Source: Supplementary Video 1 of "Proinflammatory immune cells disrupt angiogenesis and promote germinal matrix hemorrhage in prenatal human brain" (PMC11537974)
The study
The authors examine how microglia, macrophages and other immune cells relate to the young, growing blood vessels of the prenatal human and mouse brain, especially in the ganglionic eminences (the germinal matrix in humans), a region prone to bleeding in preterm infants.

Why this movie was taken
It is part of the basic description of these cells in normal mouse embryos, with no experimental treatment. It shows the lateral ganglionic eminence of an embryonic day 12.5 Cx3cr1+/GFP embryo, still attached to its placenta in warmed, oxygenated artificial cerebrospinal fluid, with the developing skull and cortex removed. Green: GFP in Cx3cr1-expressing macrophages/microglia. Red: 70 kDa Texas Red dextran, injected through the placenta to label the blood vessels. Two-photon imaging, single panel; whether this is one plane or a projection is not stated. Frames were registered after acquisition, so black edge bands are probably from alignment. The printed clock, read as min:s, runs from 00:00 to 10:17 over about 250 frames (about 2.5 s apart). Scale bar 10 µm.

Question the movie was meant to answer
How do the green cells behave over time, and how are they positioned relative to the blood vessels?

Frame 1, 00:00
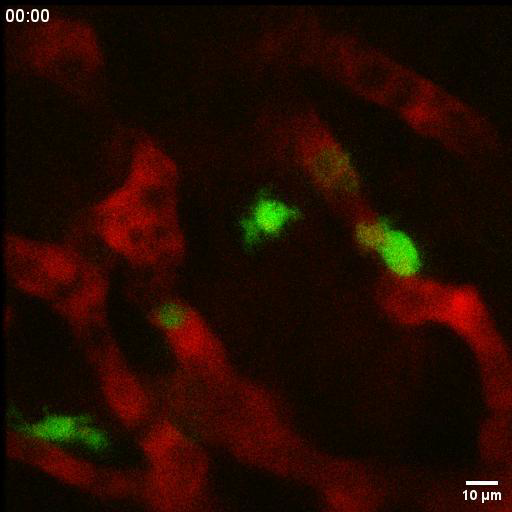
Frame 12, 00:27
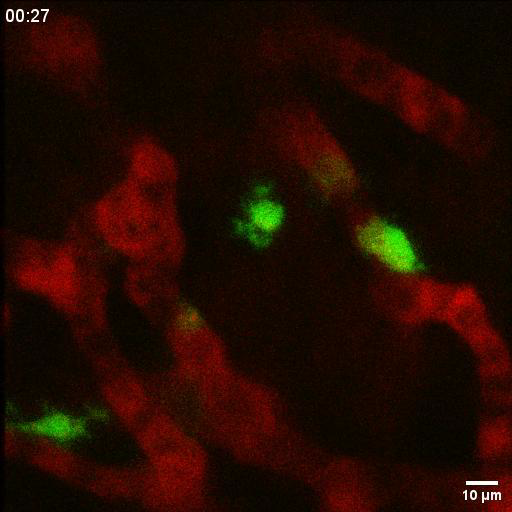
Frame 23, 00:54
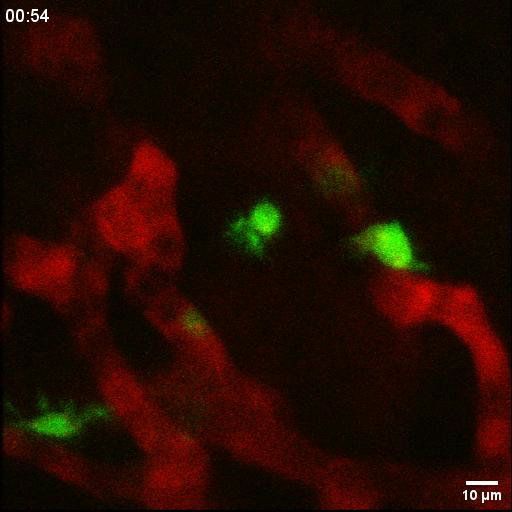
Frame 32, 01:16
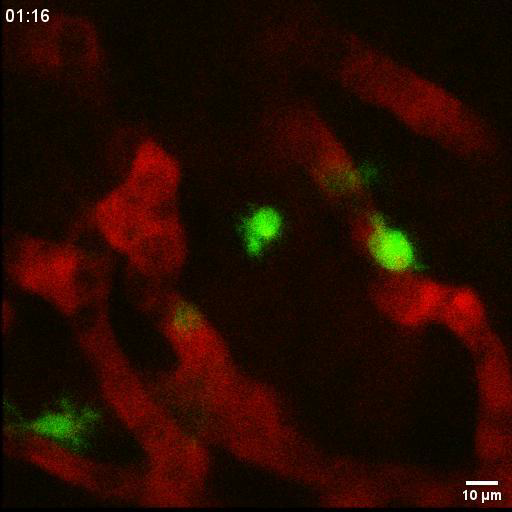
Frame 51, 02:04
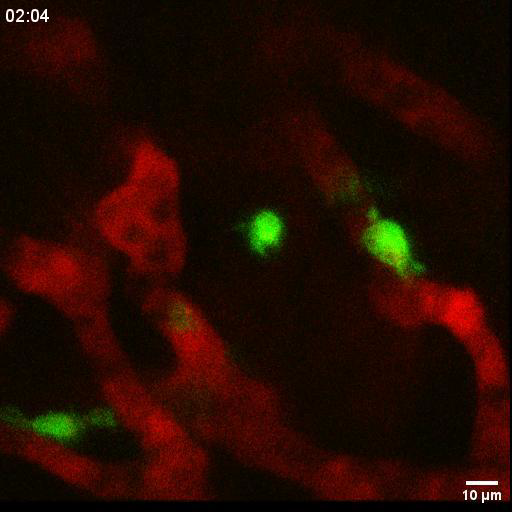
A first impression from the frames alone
A vessel neck fills with plasma tracer as the dim GFP cell at its mouth leaves, suggesting a partial intraluminal obstruction that is released. Seen: from 00:00 to about 03:15 the neck is dim and often occupied by dye-excluding profiles, and bright dextran begins at or just past the dim cell. In the first frames the cell's footprint looks green rather than yellow, as if plasma were displaced there. Around 03:30-03:48 the cell slips along the vessel and is lost. A dye-excluding round profile then sits near its old place (03:40), and the neck becomes a continuously filled tube that stays better filled afterward, although vessels to its left dim. Inference: an adherent leukocyte or macrophage inside the lumen was narrowing the path and holding back blood cells, and its departure restored plasma filling. My notes discussed only the cell's compartment and missed this link to the neck. Against it: blood cells still rearranged in the neck earlier, so any block was partial, and a focus change bringing the neck into plane could look alike. It is one event with no flow measurement.

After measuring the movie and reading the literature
Blood restarts as an immune cell slips away
In one embryonic mouse brain vessel, blood that had stood almost still for about two and a half minutes began to flow within one frame (2.5 s) of a green immune cell inside the vessel slipping away; this happened once, so whether the cell was the plug or was simply carried off is untested.

What is untested comes first: this is one event in one vessel of one embryo, with no z-stack, no removal of the cell and no repeat. It shows a coincidence in time, not a cause.

A narrow neck in the lateral ganglionic eminence joins a blood-filled sinus to a lower vessel. A dim Cx3cr1-GFP cell sits at its lower mouth for three and a half minutes. The first reader saw the neck fill with plasma tracer as the cell left, and proposed a released partial plug.

The event is real. In a kymograph, blood-cell shadows in the neck form nearly horizontal bands from frame 28 to 85, so the blood stands still. The pattern four frames later still correlates at 0.81. From about frame 88 the bands become diagonals at about 2 um/s and that correlation vanishes. Cell and blood start to leave within one frame of each other. The neck brightens 1.24-fold against 1.06 elsewhere, with geometry steady, so a focus shift does not explain it.

Was the cell the plug? While stalled, cell and column slid back and forth together by about 10 um (r=0.89) with no lead in velocity. That fits a piston, or a loose cell in stagnant blood. Against a plug: the column crept past the still cell in frames 12-26; the visible cell is 7-9 um wide in a 12-15 um lumen with tracer on both sides; and two segments with no GFP in them also stalled, the right capillary in frames 231-238 and the left limb in about 108-117. Video 3 is static even where no GFP is present. For a plug: those two stalls lasted only 20-25 s against about 150 s in the neck, the one other long stall in this movie has a GFP process touching its vessel, and the neck stall was local. I lean to a local stall ending, with cell and blood swept out together (about 55%), and keep the partial plug at about 33%.

The source paper shows this very cell in Fig. 2a(iii), no. 2, 'rolling within the blood vessel before releasing into the circulation'; Extended Data Fig. 2 adds only cell locations. No mention of the standing blood was found. The nearest opened paper outside it, PMC5758709, describes rolling and adhering CX3CR1+ precursors in embryos; adult capillary stalls are detected by this same signature, and unstable flow in young loops is known in zebrafish. What remains new is a stall and restart timed to such a cell in embryonic brain. Fast z-stacks with labelled endothelium, counting stalls with and without a cell in the lumen, would decide it.

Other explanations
1) GFP cell is a partial plug, released (first reader), about 33%. For: same-frame timing (1 of 1), narrow site (12.2-12.8 um at s 100-120), shadows stacked behind and bright plasma ahead, long and local stall. Against: blood passes in frames 12-26; lumen not filled in plane; still stalled when the cell has shifted to s about 147 where the lumen is nearly 15 um. Out-of-plane fit unknown.

2) Jammed blood cells are the plug, GFP cell a bystander, about 8%. For: stacked shadows. Against: the column slides about 10 um as a body.

3) Focus or stage drift, about 2%. Slow drift is present, but cannot make diagonals out of bands; geometry outside the neck (0.987, 0.982, 0.989) and a bright neighbour (250-251, near saturation, so a weak control) are steady at release.

4) Cell on the outer wall, about 2%. It overlies the lumen, moves with the blood and leaves along the axis; the authors call it inside the vessel. No z view of this cell is shown.

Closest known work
Nearest opened: PMC5758709 (passages): Cx3cr1+ pre-macrophages roll (about 25 um/s) and transiently adhere in E10.5 yolk-sac and embryo vessels, few intravascular after E12.5. Same cell class and behaviour; no flow stop in the passages read. Left as new: the blood standing still and restarting with the cell's exit, in E12.5 brain.

PMC11537974 (opened): same movie; rolling and release reported, blood behaviour not found.

PMC10495839 (opened, passages): adult cortical capillary stalls found by the same signature; suggests adherent neutrophils may drive longer stalls. Adult, no macrophage.

PMC3419171 (opened, passages): zebrafish midbrain segments to be pruned have low, variable, bidirectional flow; beads block flow. No leukocyte plug.

PMC11710454, PMC8395146 (search abstracts only): neutrophils or leukocytes plugging adult brain capillaries in disease.

Eight searches returned no embryonic brain macrophage stopping and releasing flow; absence from a title/abstract search is weak evidence.

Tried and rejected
Focus drift as cause (rejected). Repeated or spliced frames (none). Order of events: a lag test suggested blood led by 1-2 frames, the velocity test peaks at lag 0; no order claimed. GFP amount as a readout of blockage: not significant. Bottom-left long stall as a GFP-free control: not used, GFP process touches that vessel. Video 3 lodged cell as a second plug: uninformative. A first stall detector (0.07 threshold) missed the two short GFP-free stalls; a rule scaled to each vessel found the right-capillary stall at both thresholds but the left-limb one only at the looser threshold; both are plain in kymographs. The looser rule also flags low-contrast late windows with poor pattern correlation, which are not counted. The a check row for frames 89-91 locked onto another cell and is discarded.

